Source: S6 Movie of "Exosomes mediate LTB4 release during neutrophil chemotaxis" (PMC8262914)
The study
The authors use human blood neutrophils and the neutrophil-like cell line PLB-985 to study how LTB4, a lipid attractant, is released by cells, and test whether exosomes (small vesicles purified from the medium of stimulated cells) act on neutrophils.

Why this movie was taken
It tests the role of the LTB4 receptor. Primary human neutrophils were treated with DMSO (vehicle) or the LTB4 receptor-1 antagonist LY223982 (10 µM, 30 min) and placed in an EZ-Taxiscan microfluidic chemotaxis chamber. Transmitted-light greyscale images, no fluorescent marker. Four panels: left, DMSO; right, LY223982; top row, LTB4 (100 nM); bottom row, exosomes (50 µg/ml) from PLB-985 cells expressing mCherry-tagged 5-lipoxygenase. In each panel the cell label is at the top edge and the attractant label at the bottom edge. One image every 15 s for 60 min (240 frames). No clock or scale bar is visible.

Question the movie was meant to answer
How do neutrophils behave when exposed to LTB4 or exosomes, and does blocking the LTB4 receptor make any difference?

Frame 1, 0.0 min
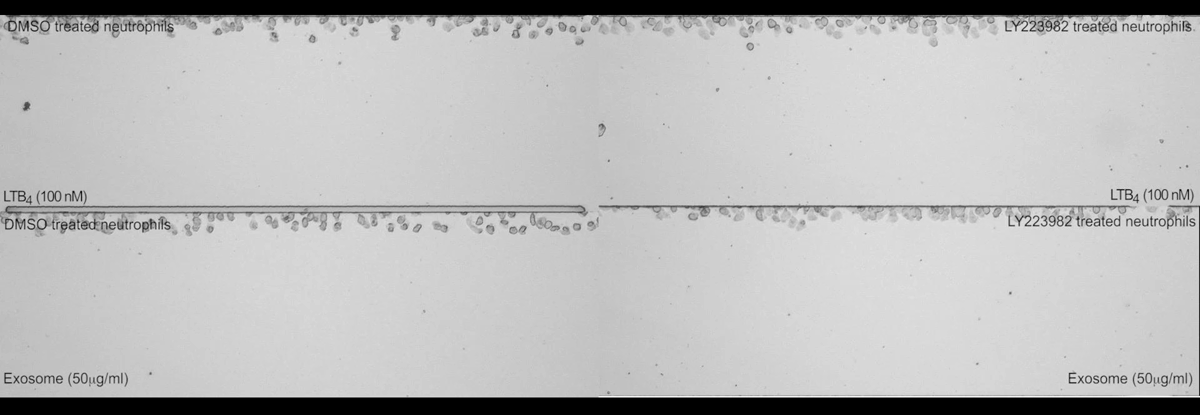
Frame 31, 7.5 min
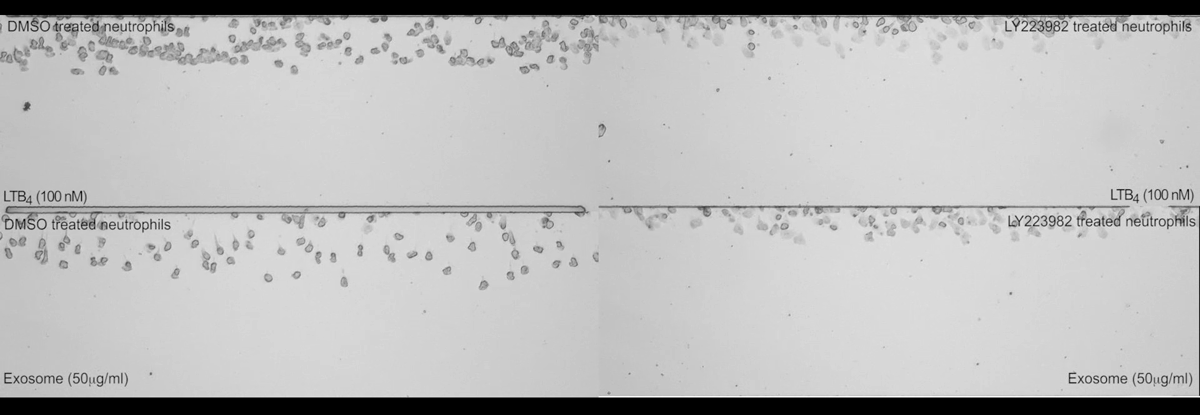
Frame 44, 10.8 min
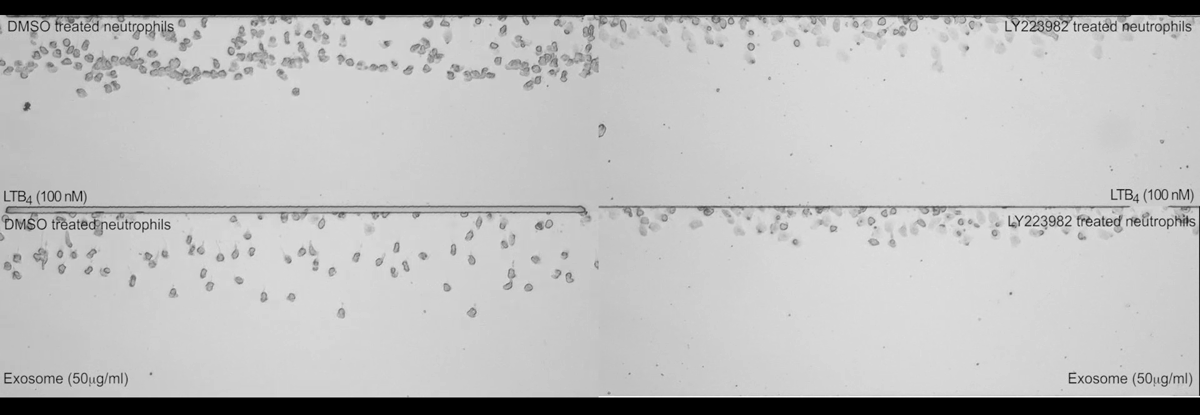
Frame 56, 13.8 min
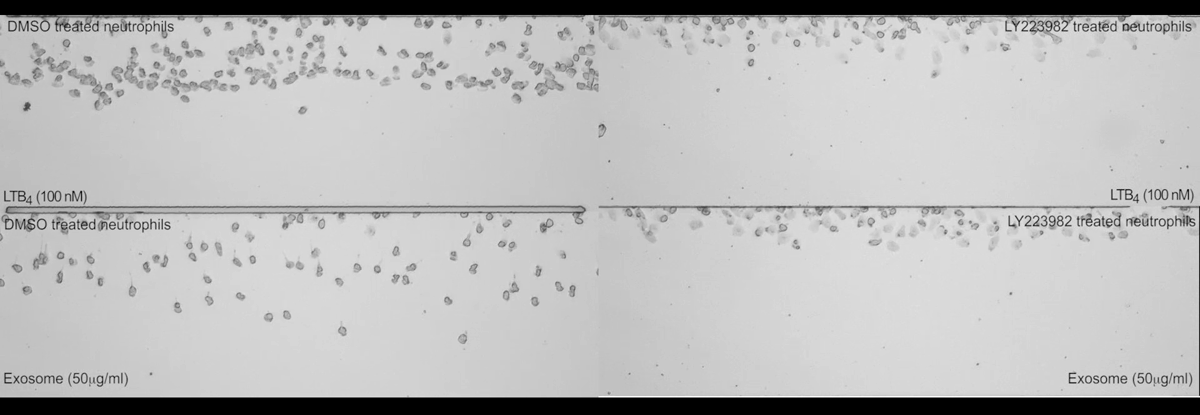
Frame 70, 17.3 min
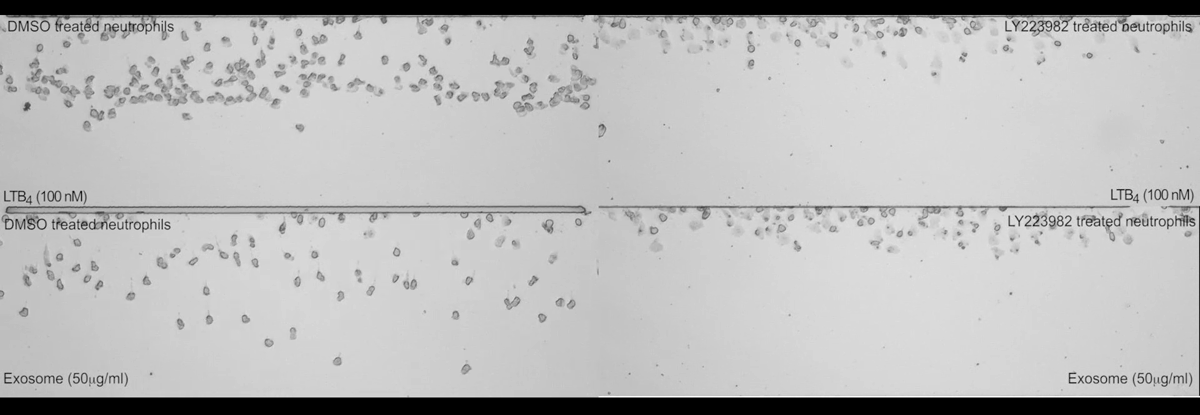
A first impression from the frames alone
Cells respond to exosomes sooner than whole vesicles should be able to diffuse across the channel. Frames: exosome-facing cells are already ahead of the edge by about 1.5-3.3 min, and many are polarised and a third of the way across by 7.5 min, while antagonist-treated cells facing exosomes barely leave the edge. Established knowledge: vesicles around 100 nm diffuse roughly a hundred times more slowly than a small lipid. Over a channel some 15-25 cell diameters wide, simple diffusion should take tens of minutes or more for vesicles, against about a minute or so for free LTB4. Inference: the earliest cue may be LTB4 that has left the vesicles (or is made by enzymes they carry), with intact exosomes arriving later if at all. Flow during injection, or early unguided seepage, could also produce an early response.

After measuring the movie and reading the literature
Neutrophils answer exosomes before exosomes should diffuse across
In one movie most tracked white blood cells head towards a distant exosome source within the first three minutes, before whole vesicles should reach them by diffusion alone, but two sister movies show a slower start and the cause, freed LTB4 or stirring during loading, is untested.

What is missing comes first. The claim that freed LTB4 is the early cue needs vesicle-depleted supernatant, labelled vesicles and a check of flow at loading. None can be run on these films. A repeat could be, and 0 of 2 other exosome movies showed the immediate onset.

What is seen in S6 is firm. In the first 3.25 min, 36 of 49 tracks facing exosomes move toward them faster than 3 µm/min, against 29 of 44 facing free LTB4, 6 of 26 antagonist-treated tracks facing exosomes and 3 of 27 in buffer from S5. The first minute already shows it (27 of 40). The result holds at matched starting depth and across the panel width, and a tracking-free front reaches 80 µm by 7.5 min. Drift and repeated frames do not explain it.

Whole vesicles are hard to fit to that first minute. Over a 260 µm channel without flow, 100 nm vesicles 220 µm away would be at about 3e-8 of source level at 2 min; 40 nm vesicles at 7e-7 at 1 min and 5e-4 at 2 min; free LTB4 about 37% at 1 min. The paper reports about 36 nm by electron microscopy but a hydrodynamic peak near 100 nm. Because the response needs the LTB4 receptor, freed LTB4 is the simplest carrier. This is calculation and inference, not demonstration.

Several measurements go against it. S5 exosome tracks (18 of 73) are not separable from buffer (3 of 27, p=0.17) in 3.25 min, nor S7 (17 of 38) from MK886 exosomes (8 of 27, p=0.3); both separate by 3.25-7.5 min. Small vesicles might meet that later timing. S5 free LTB4 also accelerates slowly, so onset is a poor gauge of carrier size. Antagonist-treated exosome cells advance faster than buffer cells (p=0.012), so part of S6 may be unguided. S7 had the higher stated dose yet the slower start.

Loading is the strong rival: 1 µl is injected in the usual protocol, and the Methods I read omit the delay to frame 1. No specks drift after frame 1, but earlier flow would be invisible.

The source paper, the nearest one opened, plots tracks and whole-run speeds and leaves LTB4 release from exosomes unexplained. The onset-versus-diffusion comparison is what is new; a 2017 modelling paper that may contain it could not be opened. The claim is limited to one chamber.

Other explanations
1. Loading, about 35%: injection pushes whole vesicles or attractant into the channel, or cells were exposed before frame 1. For: 1 fast and 2 slow exosome chambers; exosome/LY drifts early; injection of 1 µl is standard. Against: front at frame 1 only 25 µm vs 20 µm in buffer; no drifting specks after frame 1, which cannot rule out earlier flow. Untested.
2. Small vesicles at low numbers, about 13%. For: 36 nm by electron microscopy; 40 nm would reach about 3% of source at 5 min and 12% at 10 min, enough perhaps for S5/S7. Against: 7e-7 at 1 min, when 27 of 40 S6 tracks already move; hydrodynamic size peaks near 100 nm.
3. Unguided spreading or primed cells, about 7%. For: exosome/LY drift vs buffer, p=0.012. Against: 36 of 49 vs 6 of 26; holds at matched starting depth.
4. Another small attractant such as carried-over fMLP, about 3%. Against: gradient purification and wash; LY blocks, while LY cells still chemotax to 1 µM fMLP. Weak fMLP relayed through LTB4 is not excluded.

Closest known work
Nearest opened: PMC8262914, the source paper. Same: exosomes attract through the LTB4 receptor, LTB4 is presumed to leave exosomes, mechanism unknown. New here: onset counts set against diffusion time, and the disagreement between S6 and S5/S7.
PMC4711796 (opened): commentary; exosomes contain and release LTB4, route undecided. No timing.
PMC12826496 (opened, passages): theory of guidance by slowly diffusing exosomes; no test in this chamber.
PMC12922757 (opened, passages): neutrophil exosomes carry cPLA2α and LTB4 enzymes, inhibitor alters LTB4 in isolated exosomes; supports synthesis by vesicles, not arrival time.
PMC8262912 (opened): retraction of the 2016 version over electron microscopy and a blot; the 2021 paper is the corrected version; these movies are not named.
PMC5374612 (opened, passages): chamber size and injection.
PMC5687044 (Szatmary 2017, exosome relay model): likely closest, not in the open collection, unread.

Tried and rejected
'Exosomes always act at once': rejected, 0 of 2 sister movies. 'A lag is special to exosomes': rejected, S5 free LTB4 accelerates too. Drift, repeated frames: excluded. Visible flow after frame 1: none in S6 exosome, with positive control; earlier flow not excluded. Starting depth or one side of the panel driving the effect: excluded. Slowing near the loading edge as gradient decay: set aside, since only left-behind cells remain there. Dose effect between movies: untestable, S5 is labelled 25 µg/ml in the movie and 100 µg/ml in the legend, and S7 (100 µg/ml in its legend) starts slower than S6 (50 µg/ml), against a simple dose effect.

